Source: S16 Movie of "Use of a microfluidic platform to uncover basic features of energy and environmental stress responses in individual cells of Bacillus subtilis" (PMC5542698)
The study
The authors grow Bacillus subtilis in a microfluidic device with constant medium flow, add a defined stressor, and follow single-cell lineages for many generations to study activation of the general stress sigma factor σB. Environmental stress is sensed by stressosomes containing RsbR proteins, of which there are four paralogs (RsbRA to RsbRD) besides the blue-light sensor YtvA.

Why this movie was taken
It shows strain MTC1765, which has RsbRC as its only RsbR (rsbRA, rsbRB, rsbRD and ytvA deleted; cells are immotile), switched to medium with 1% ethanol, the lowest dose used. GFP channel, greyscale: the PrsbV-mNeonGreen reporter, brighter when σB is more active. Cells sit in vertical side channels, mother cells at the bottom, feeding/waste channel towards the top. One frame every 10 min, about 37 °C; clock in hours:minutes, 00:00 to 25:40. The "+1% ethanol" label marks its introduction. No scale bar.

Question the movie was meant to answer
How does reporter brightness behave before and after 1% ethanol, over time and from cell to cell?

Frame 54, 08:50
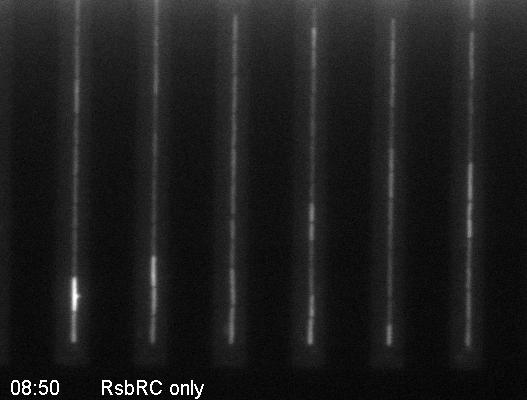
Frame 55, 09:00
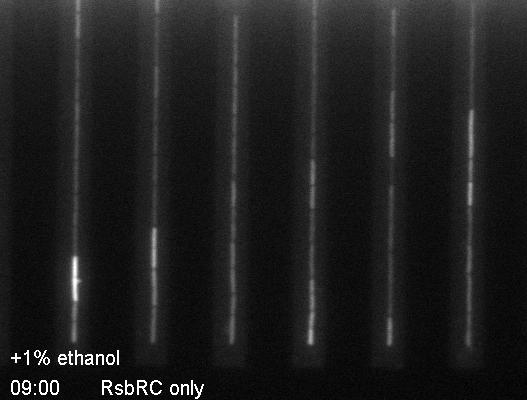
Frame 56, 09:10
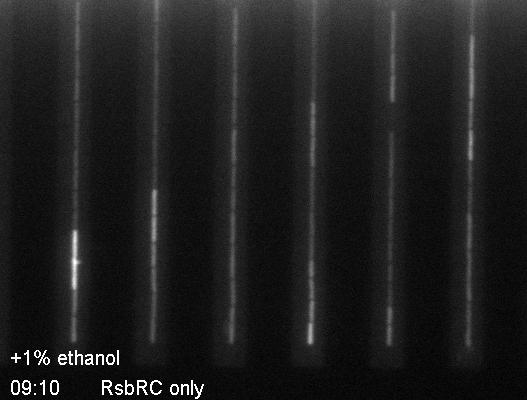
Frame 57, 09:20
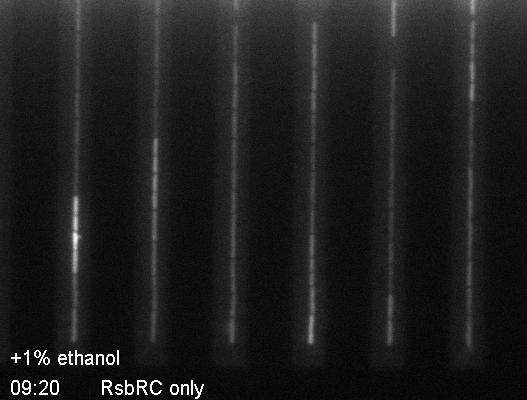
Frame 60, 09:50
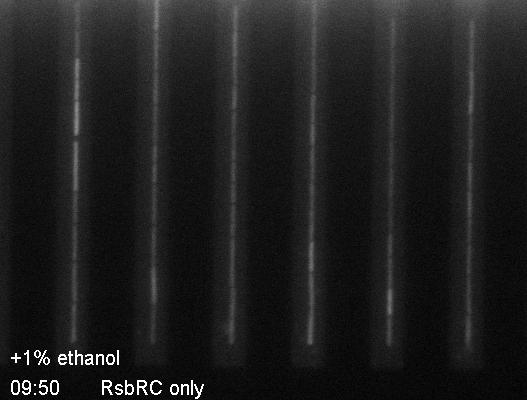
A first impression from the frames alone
All lineages fire together about 20 minutes before the ethanol label, with a brief growth dip and partial adaptation. Seen: between 08:30 and 08:40 all six files brighten together, growth slows for one interval, typical brightness peaks near 09:00 as the label appears, and it then settles above the old baseline. Known: the reporter lags σB activation because of transcription and fluorophore maturation, so the trigger came earlier still. Inference: the first event may be a response to the switch itself (flow interruption, pressure, temperature, oxygen), or ethanol arrived early and the stressosome adapted. A short nutrient pause could also act through the energy branch (RsbP/RsbQ), which does not need RsbRC. The apparent dose response depends on which is right.

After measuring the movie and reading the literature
Handling the medium switch probably triggered this pulse
All six bacterial files light up together about 20 minutes before ethanol is marked as added, probably because changing over the pumps and tubing disturbed the cells, with the ethanol itself arriving later.

What is missing comes first: no mock switch or dye record exists for this strain, so the cause is inferred.

The pulse itself is real. In 6 of 6 files of RsbRC-only cells the reporter rises between 08:30 and 09:00, reaching 1.3 to 1.9 times baseline, mostly before the ethanol label. Using a window that tolerates focus change, every lane exceeds its own earlier maximum, and the mean step is about nine times the largest earlier one. Growth dips in 6 of 6 lanes, from 0.305 to 0.26 and then 0.23 per 10 minutes, recovering by 08:50. The dip begins one interval before the brightening.

A clue missed by the first reader is that cell-free glow near the feeding channel falls sharply at 08:30. It falls at the same frame in two other movies, RsbRC-only 4% and RsbRA-only 1%. Both have a weak early rise, but it is close to noise: only 2 of 4 and 1 of 4 lanes pass the strict test, and RsbRA-only cells show no growth dip. RsbRC-only 2% and rsbU-deleted 2% have neither glow fall nor early rise. In the main movie the glow fall extends to all cell-free bands, so lamp or focus may contribute.

The stronger argument is arrival time. At 4%, growth falls to 0.12-0.15 in 4 of 4 lanes at 09:20-09:30, not at 08:30, and the reporter then climbs past fivefold. The Methods say the switch is made by hand and that the second medium needs about 50 minutes to reach the cells. Counting 50-60 minutes back gives the glow fall. I infer that the early pulse answers the handling, at about 65%. Whether flow, pressure, temperature, oxygen or nutrients acts, and whether RsbU or RsbP carries it, is untested.

Early ethanol remains possible (20%), because these lanes may not share one delay, and CCCP at 40 and 55 uM peaks at time zero in S2 Fig. At 25 uM, however, S2 Fig shows a small bump at zero and a larger one about 50 minutes later.

The paper plots this bump in S5C and S7 Figs, with raised variation in S8, without comment in the passages read. Its DMSO switch control is flat in Fig 2. The nearest opened paper, PMC9765535, already treats flow stoppage as a source of spurious reporter activity. What is left is small: the bump at time zero in the 1% RsbRC trace should not be counted as ethanol response without a mock switch. The later 1.3-fold level may still be one.

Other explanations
1. Ethanol arrived by 08:30 and cells adapted: about 20%. For: brightness stays raised; growth dips in 6 of 6 lanes; the label time is approximate; lanes could differ in delay. Against: at 4% the big growth drop comes at 09:20-09:30 although glow falls at the same frame as here; the early rise is smaller at 4% (about 1.24x) than at 1% (1.5x).
2. Nutrient pause via RsbP/RsbQ: a route within the best explanation, about 25% of it. Untested: the one rsbU-deleted movie has no glow fall, and no rsbP-deleted ethanol movie exists.
3. Imaging artefact (lamp, focus): about 8% for the main movie. Background falls while cells gain, 6 of 6 lanes rise in the focus-tolerant window, cells differ strongly, and growth changes too. It could explain much of the weak rises in the two sister movies (about 40%).
4. Chance or a local event in this device lane (bubble, clog) not linked to the switch: about 7%.

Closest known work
Nearest opened: PMC9765535 (passages). Same group and plumbing; repeats experiments when reporter activity may be spurious from clogs or medium-flow stoppage, and marks some peaks as artefactual because only one replicate had them. Same: flow disturbance recognised as a source of false reporter peaks. Left as new: the timing in this movie, growth dip then pulse before the ethanol label.
PMC5542698 (source, passages and figures): same bump plotted without comment.
PMC10900884 (opened, passage): switching as before, nothing on pulses.
PMC2862951 (abstract only, not opened): rsbV promoter also responds to carbon starvation.

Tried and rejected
Per-lane growth fits lost half the values; joint fit with bootstrap used instead. Automatic label finding failed for rsbU-deleted and DMSO; read by eye. Narrow-window DMSO ratios too noisy. My first count of 2 sister movies as clear repeats was weakened by the strict lane test. Literature search on switch artefacts returned nothing relevant. Adaptation is not needed for the fall after 09:00: a brief trigger plus dilution by growth would also give it.

